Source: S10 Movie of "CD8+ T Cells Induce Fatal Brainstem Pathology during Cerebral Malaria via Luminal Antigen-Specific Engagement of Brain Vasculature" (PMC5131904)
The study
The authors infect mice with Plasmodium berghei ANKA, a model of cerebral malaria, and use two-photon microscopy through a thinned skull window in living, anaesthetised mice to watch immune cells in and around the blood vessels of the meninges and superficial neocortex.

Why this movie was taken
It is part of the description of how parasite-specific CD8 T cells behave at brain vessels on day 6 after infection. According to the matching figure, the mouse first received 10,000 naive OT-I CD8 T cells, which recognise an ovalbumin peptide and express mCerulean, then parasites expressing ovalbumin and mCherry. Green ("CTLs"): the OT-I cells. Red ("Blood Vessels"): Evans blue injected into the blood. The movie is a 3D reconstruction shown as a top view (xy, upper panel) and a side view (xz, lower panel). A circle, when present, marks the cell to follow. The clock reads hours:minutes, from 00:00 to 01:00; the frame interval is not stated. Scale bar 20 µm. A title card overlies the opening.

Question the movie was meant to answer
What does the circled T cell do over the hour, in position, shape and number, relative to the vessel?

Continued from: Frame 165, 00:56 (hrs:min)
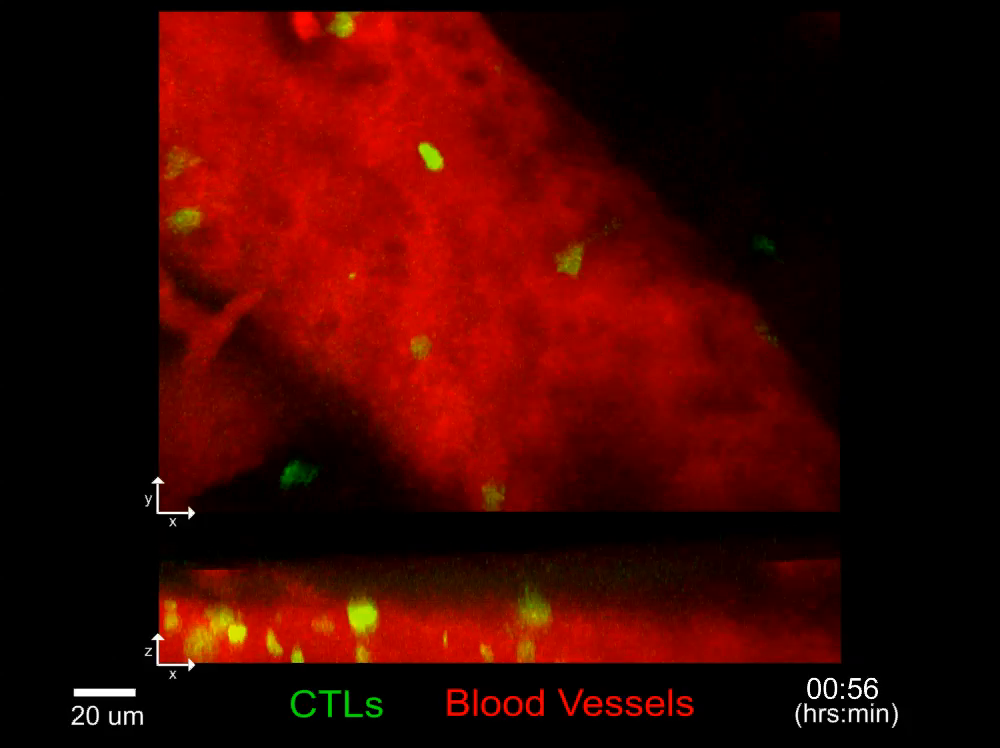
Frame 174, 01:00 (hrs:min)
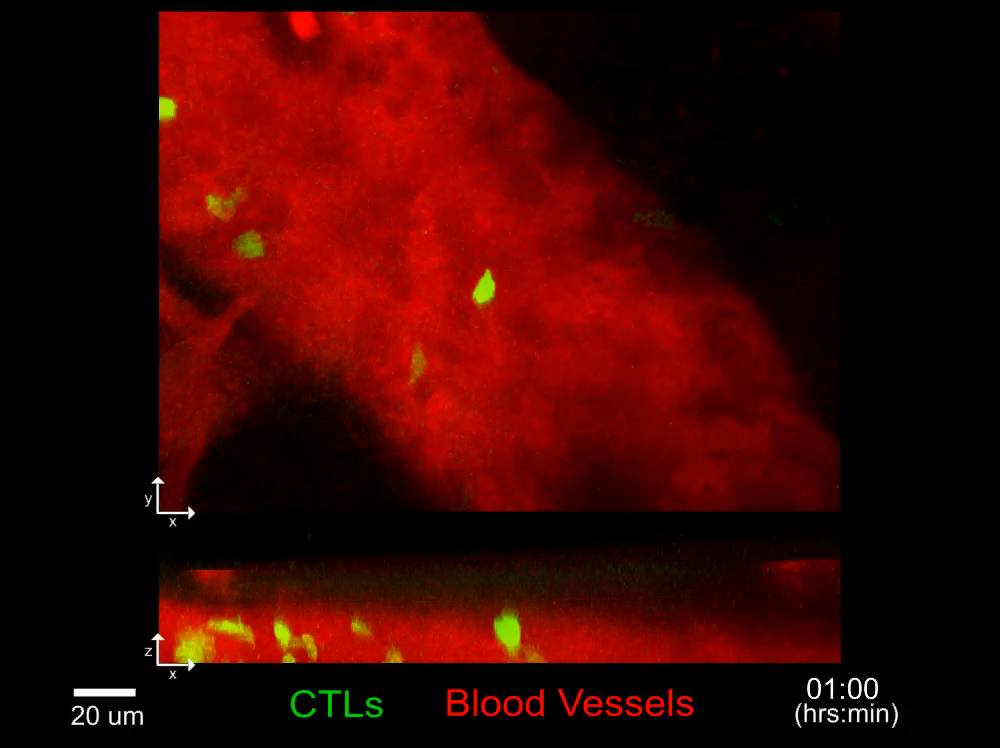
The OT-I cells keep patrolling until the movie ends, and no second division appears. The margin cell that had turned inward reverses and returns almost 30 µm to the far margin at 7-8 µm/min, flattening and dimming. It retraces its thin trail, so that trail may have been an emerging front rather than a uropod. This back-and-forth favours active crawling with repeated repolarisation over drift with the blood. A bright cell, probably the earlier fast crawler, slows from about 14 to 11 µm/min and is broad in front and tapered behind. Two others advance side by side at about half that speed.

A rounded cell, probably the arrested one, elongates by 00:59 without dividing, supporting a reversible pause. The cell in the dye-poor gap fades and is lost by 01:00, probably leaving the imaged volume. The faint body that is probably the leading daughter disappears at the far margin after 00:57, and the probable later-moving daughter fades at the lower edge of the field, so both final fates remain open. Over the hour, one adherent T cell became two motile cells, with no wall crossing seen.

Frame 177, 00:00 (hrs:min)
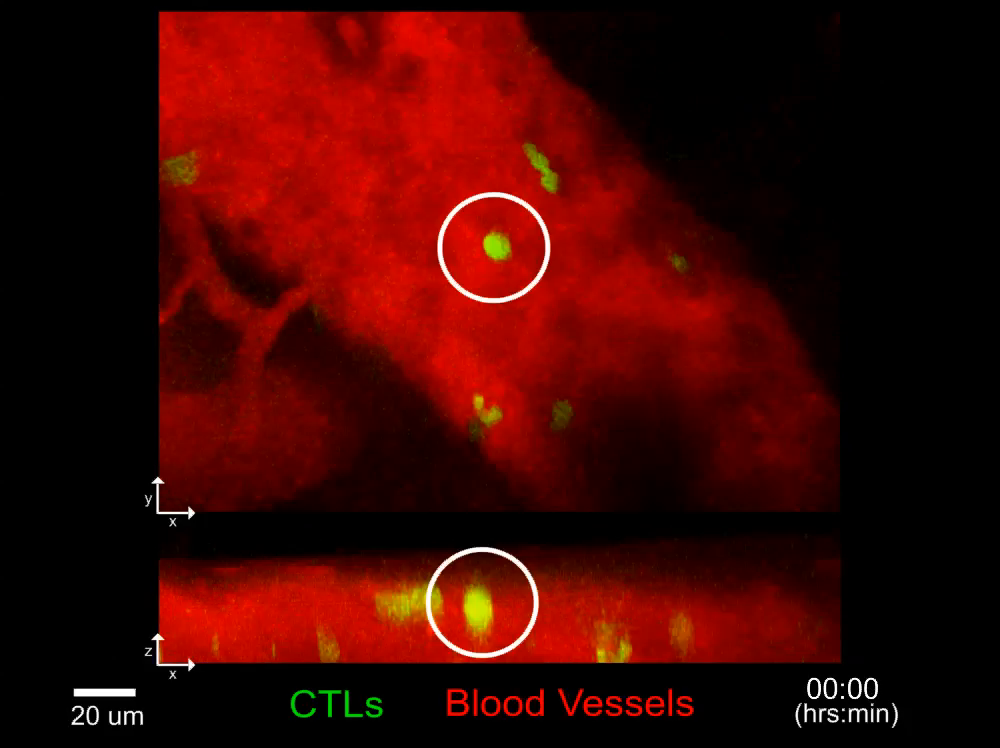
The OT-I cells have not reversed or re-fused: the clock returns to 00:00, so the single, round, circled cell is the pre-mitotic parent again, before cytokinesis.

Set against 01:00, this start shows what the hour changed. One division added a motile cell, yet OT-I bodies in the field did not clearly increase, so crawling in and out probably outweighs one local division here. Plasma dye still fills the large vessel at 01:00 and the gap beside it stays dark, which argues against gross leakage, though finer barrier failure could be missed.

The tissue itself also moved: vessel margins and branches shift by about 15 µm, and the vessel sits roughly 10 µm deeper in the side view. Averaging about 0.25 µm/min, that drift cannot explain crawling at 4-14 µm/min. Such sinking could, however, partly explain the late dimming and loss of cells, including both daughters' probable tracks.

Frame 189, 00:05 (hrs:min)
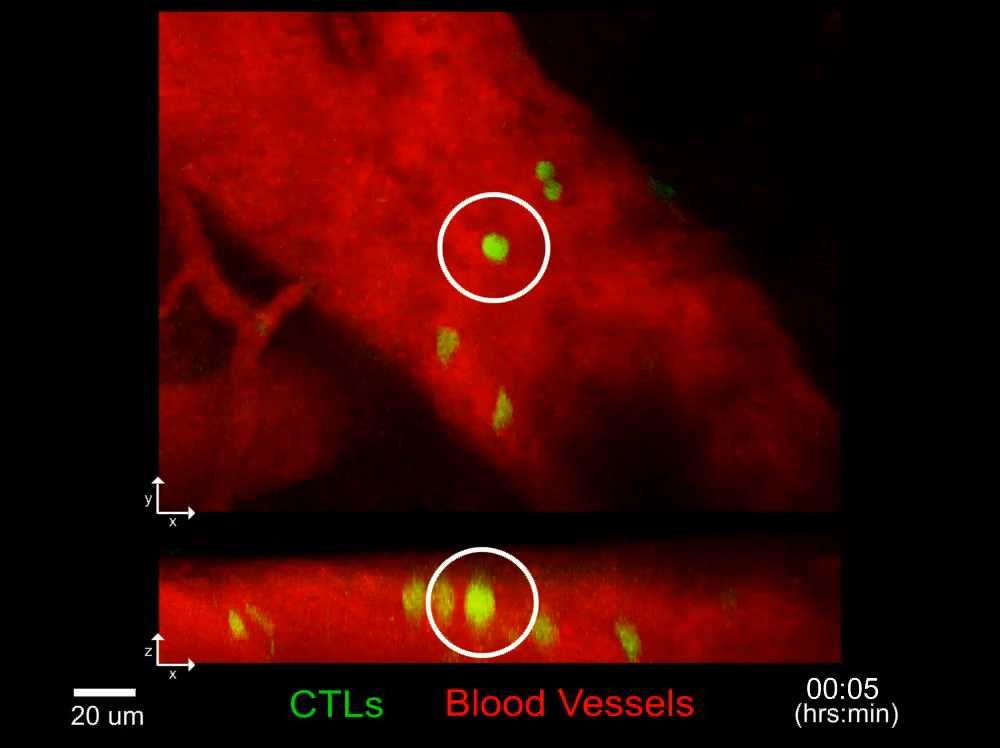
The circled OT-I cell is again the pre-mitotic parent, because the clock has restarted. It stays round, single and in place for five minutes, about five minutes before it becomes two-lobed, so it is probably in prometaphase or metaphase. Its adhesion holds while other cells crawl. Rounding into a thicker body could also help explain why its mCerulean is brightest here.

Nearby cells choose separate paths. The margin cluster comes apart by 00:02: one cell crawls steadily along the wall, about 26 µm in five minutes, while its partner veers away, then probably turns back. The cell near the opposite margin moves about 7 µm/min and fades. Opposite and changing headings again favour active crawling over drift.

Faint cells shift within the dye-poor gap by 00:02-00:04, probably outside the large vessel. Such cells therefore precede the division, so a cell seen in this gap need not be a daughter.

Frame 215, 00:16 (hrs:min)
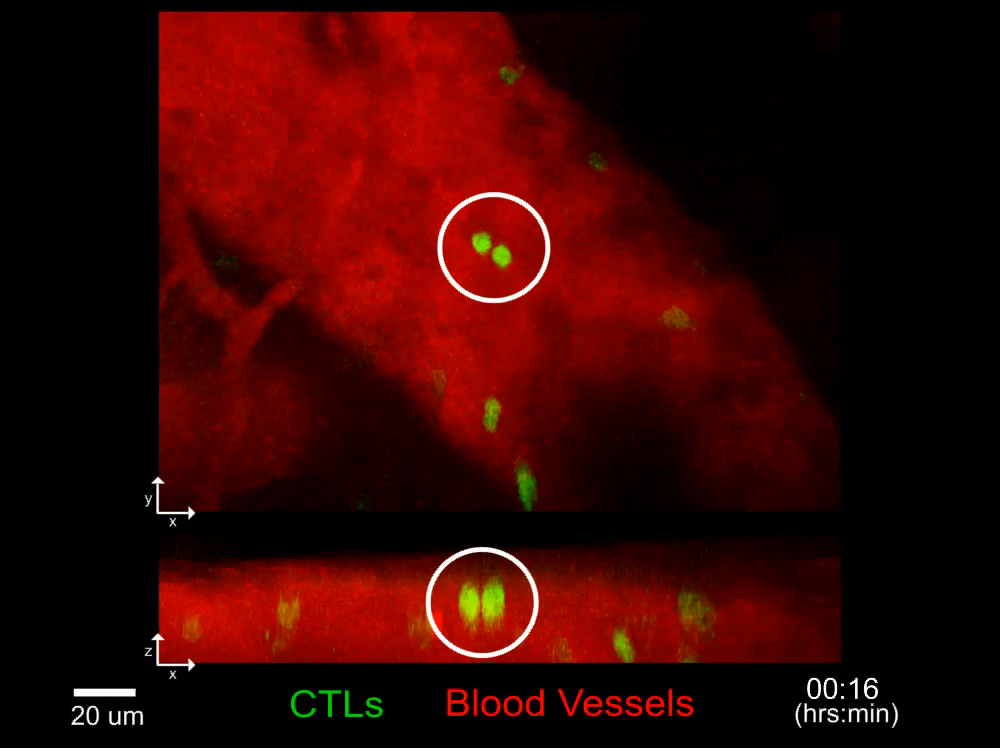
The replay again shows the adherent parent OT-I cell divide, and the timing now looks sharper. The cell lengthens slightly by 00:09, probably in anaphase, is two-lobed at 00:10 and separates by 00:12. The daughters' centres are then about 7 µm apart and spread only to about 8 µm by 00:16, so fast cleavage gives way to a near-standstill. Each daughter is about three-quarters of the parent's diameter, close to the value expected for halving a sphere's volume. They lie at similar depth, roughly along the vessel, suggesting a spindle parallel to the wall that would let both keep adhesive contact.

Meanwhile, another T cell crosses the vessel, covering about 60 µm at roughly 9 µm/min from 00:07 to 00:14 before slowing. Mitosis thus pauses migration in one cell without a general arrest of its neighbours.

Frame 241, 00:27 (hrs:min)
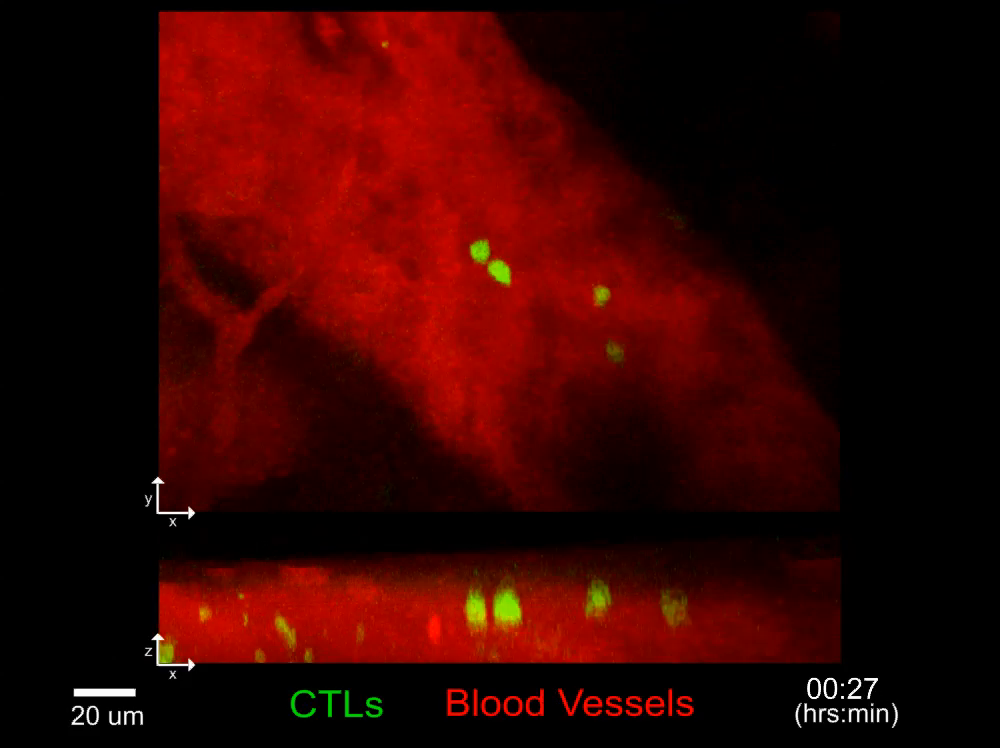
The replay shows the daughter OT-I cells remaining adherent beside each other for about 15 minutes after cleavage. Their centres fluctuate between about 6 and 8 µm apart until 00:26, then reach about 9 µm at 00:27 in both views. One wider time point is not yet lasting separation. The lower daughter, now pointed on its far side, has shifted about twice as far as its sister, so tissue drift cannot explain all of the movement. It is probably repolarising, with a new actin-rich front pulling against the old contact.

Contact with passing T cells seems not to trigger this. The crawler touching the lower daughter at 00:21 has left by 00:23, and the pair stays together. The visitor from the opposite side then passes close by and continues at a steady 9-10 µm/min until 00:27. These brief meetings look like traffic on a shared wall rather than lasting cell-cell adhesion. The first crawler probably veers toward the far margin, but it dims and its identity after contact is uncertain.

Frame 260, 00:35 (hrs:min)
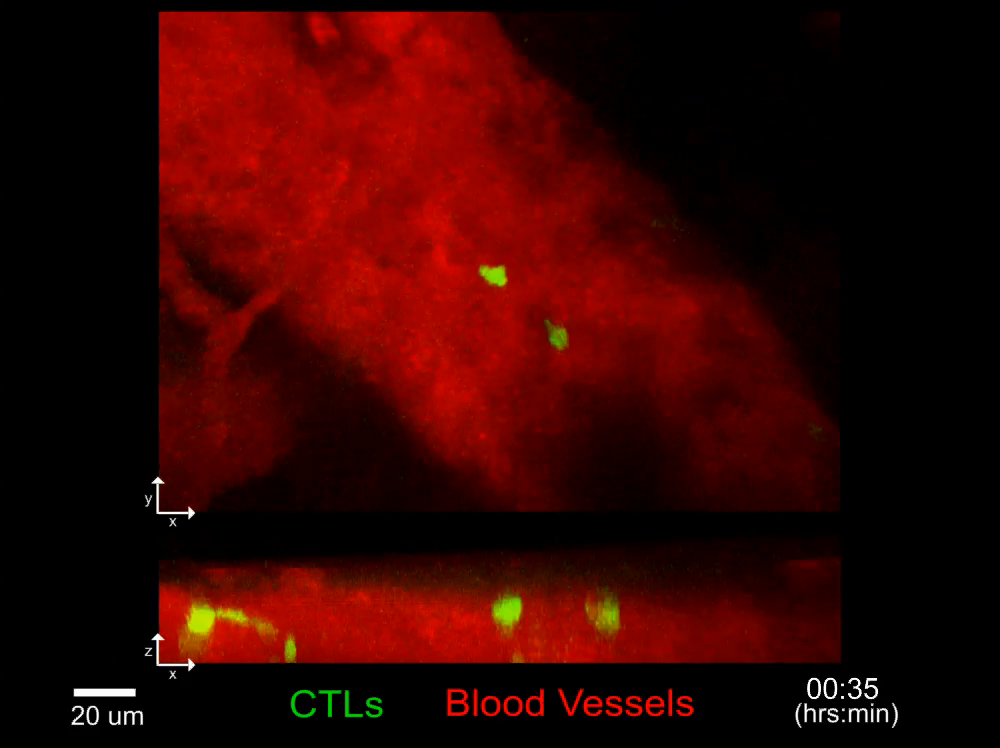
The replay shows one OT-I daughter truly leaving its sister between 00:29 and 00:31, first slowly, then faster. It covers about 12 µm from 00:29 to 00:33 and about 16 µm more by 00:35, bending toward the lower margin. This suggests a new actin-rich front taking hold before full crawling speed returns. Its thin rear is already several micrometres from the sister at 00:32, and a short tail still travels with the cell at 00:35, favouring a uropod over a surviving midbody bridge. It dims while staying about as high as its sister in the side view, so stretching or thinning is more likely than sinking.

The sister changes shape too. It is angular and drawn out from 00:29 to 00:31, then rounds up and steps back about 4 µm at 00:32, just as the other's rear comes away, perhaps because a shared attachment let go. From 00:33 it becomes angular again and shifts about 7 µm, partly against the tissue's drift. Two passing T cells fade by 00:31; their fate is unclear.

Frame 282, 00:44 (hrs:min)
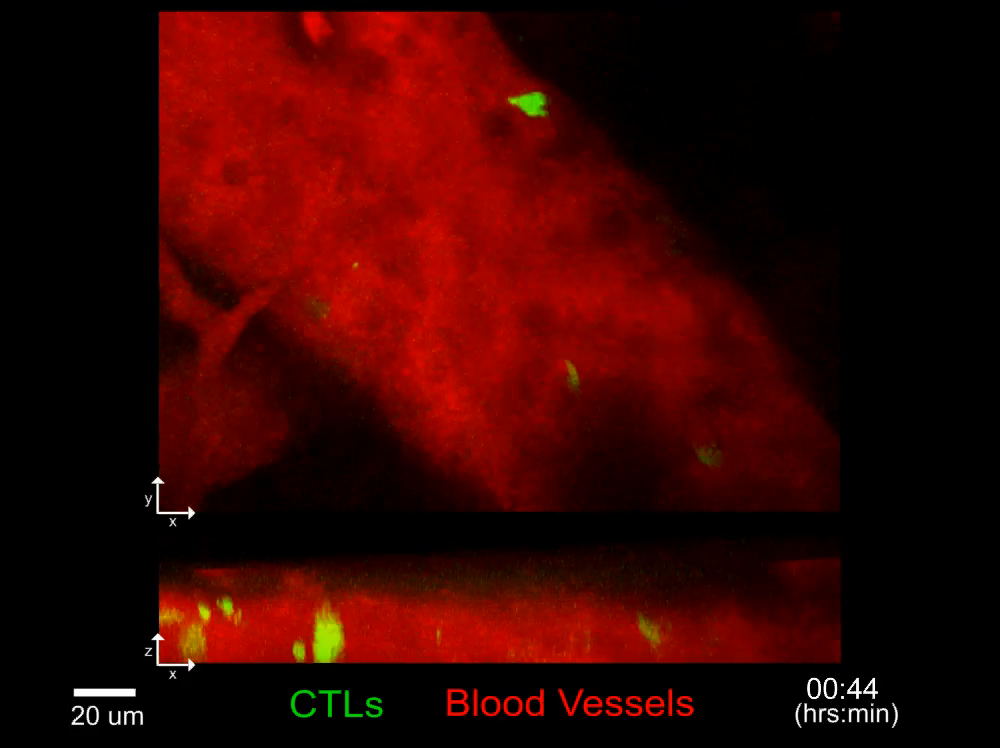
The replay shows that both OT-I daughters regain full motility, at different speeds. The later-moving one takes a thin-tailed, polarised shape by 00:37 and crawls at a nearly steady 5 µm/min, so its division left no lasting motility defect. It dims at 00:39 at unchanged height, probably because it stretches thin; by 00:44 it also lies deeper than tissue drift explains, perhaps by following the vessel's curved wall.

Its sister goes from about 5 to 8-9 µm/min and passes an oncoming cell around 00:40. Smooth tracks favour passing over rebounding, giving about 63 µm in nine minutes, though identity remains uncertain. Such opposed paths again suggest crawling rather than carriage by flow.

The far-margin crawler averages about 14 µm/min, keeps a broad front and trailing point and sinks only by 00:44, consistent with following the wall. A compact cell seen only at 00:37 and 00:38, almost in one place, may have been briefly tethered in the blood.

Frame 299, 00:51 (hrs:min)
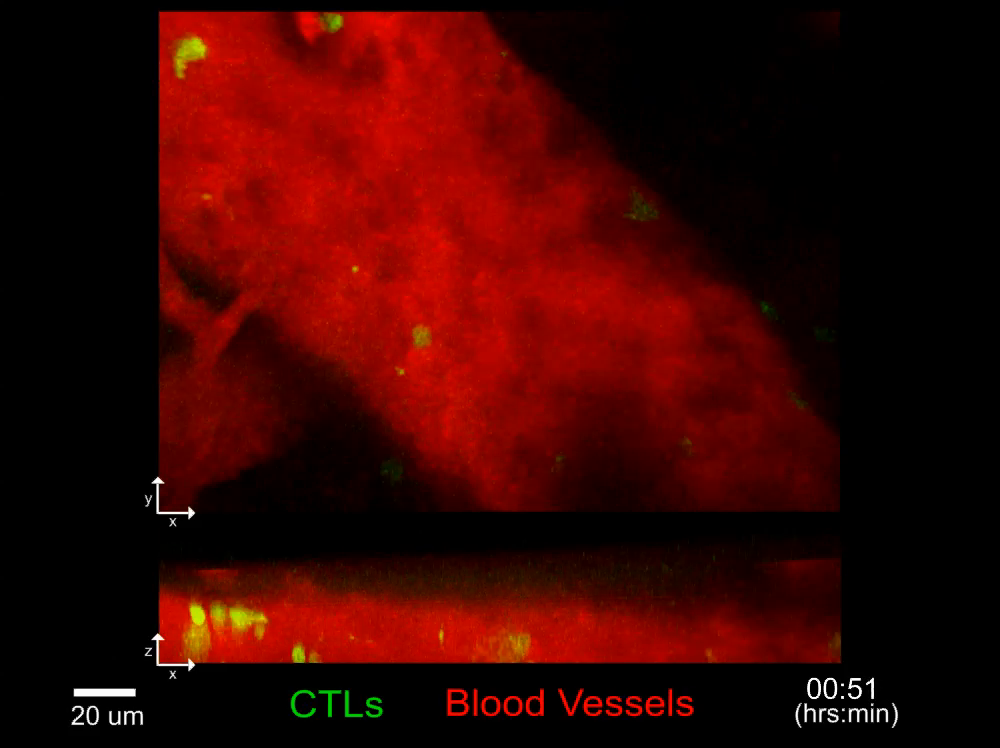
The replay shows the OT-I daughters diverge while still crawling at similar speeds, so each now steers independently. The probable leading daughter crosses to the far margin in a nearly straight path at a steady 5 µm/min, perhaps following the vessel's curved wall. The later-moving one keeps its course at 5-6 µm/min to 00:47 and leaves a trace until 00:49, while its side-view body approaches the imaged floor, so its loss more likely reflects depth than death or exit. The far-margin crawler also drops to that floor by 00:45.

Another T cell shows how quickly crawling becomes arrest. It covers about 37 µm at roughly 9 µm/min, then stops within about a minute at 00:48. It brightens as it becomes compact, probably because the stretched cell thickens. Stronger integrin adhesion or antigen recognition could cause this stop; neither is visible.

A faint far-margin cell pauses until 00:48, then probably moves about 15 µm, though a swap with another cell is possible. It lies far from the leading daughter and is a different cell.

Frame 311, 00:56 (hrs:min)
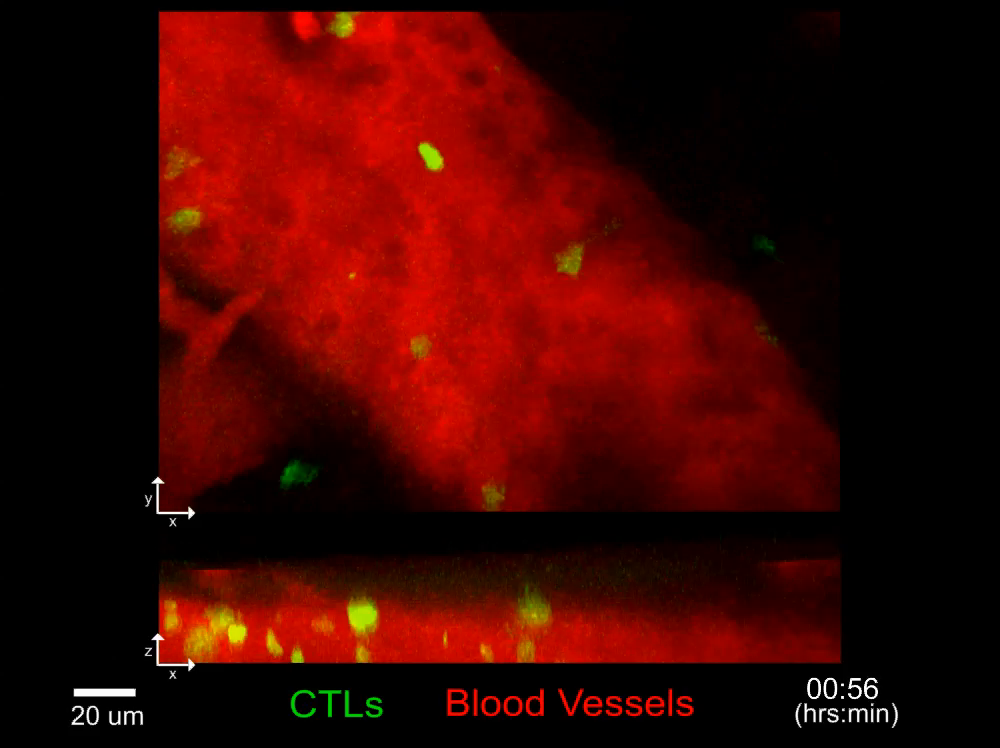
The replay shows OT-I cells patrolling both inside and beside the vessel, each at its own tempo. The cell that had lingered at the far margin moves in a burst. It first stays stretched along the margin, then crosses into the dye-filled vessel fastest around 00:53-00:54, at nearly 10 µm/min, and slows to about 4 µm/min by 00:56, probably as its front weakens. The probable leading daughter is elsewhere: it hugs the far margin as a faint body, creeping at about 5 µm/min, which suggests that it keeps crawling near the edge of the lumen. The pear-shaped crawler keeps its pace, while the arrested cell shifts no more than drift would allow.

Outside the vessel, the cell in the dye-poor gap advances about 30 µm. A second moves through the dark tissue beyond the far margin at 7-8 µm/min, so T cells are probably extravascular on both sides. Neither is seen crossing the wall. A faint cell heading along the lower margin at 5 µm/min starts where the later-moving daughter's trace ended, making it the best candidate for that daughter.

Cells appearing at the field's edge may simply crawl in along the wall rather than arrive from the blood.

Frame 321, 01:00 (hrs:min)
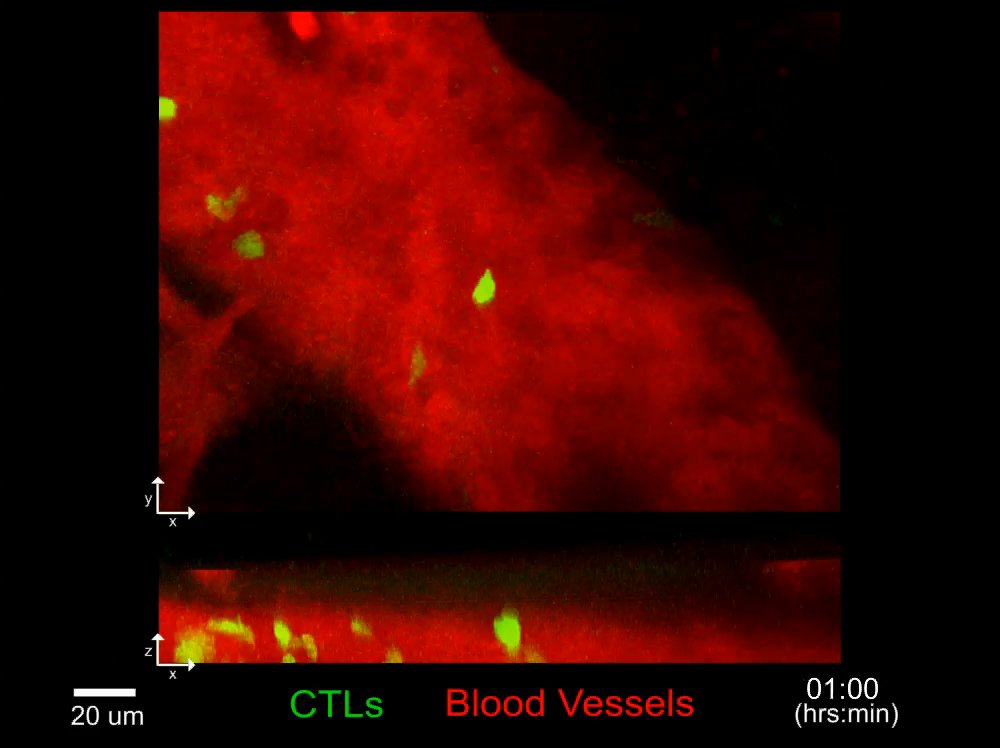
The replay ends with both division products or their likely tracks dispersed into ordinary T-cell traffic. The far-margin neighbour that had turned inward returns in another burst, fastest around 00:57-00:58 at nearly 15 µm/min, then about 5 µm/min as it dims near the wall. Such stop-and-go movement suggests repeated rebuilding of an actin-rich front. The faint body that is probably the leading daughter is lost at the same margin after 00:57, with depth or tissue sinking the likeliest reason.

The arrested cell starts to lengthen at 00:58 and becomes spindle-shaped, yet shifts only about 5 µm, so polarity returns before real travel. The paired cells advance in parallel at 5-6 µm/min, about 15-18 µm apart, perhaps sharing a local cue without touching. The fast crawler slows from about 14 to 11 µm/min.

The gap cell runs at 12-15 µm/min and is close to the field's corner at 00:59, so it most likely crawled out rather than died. The probable later-moving daughter fades at the lower edge, another cell leaves at the upper edge and one enters, showing how traffic can mask one division. Neither daughter's final fate is settled.

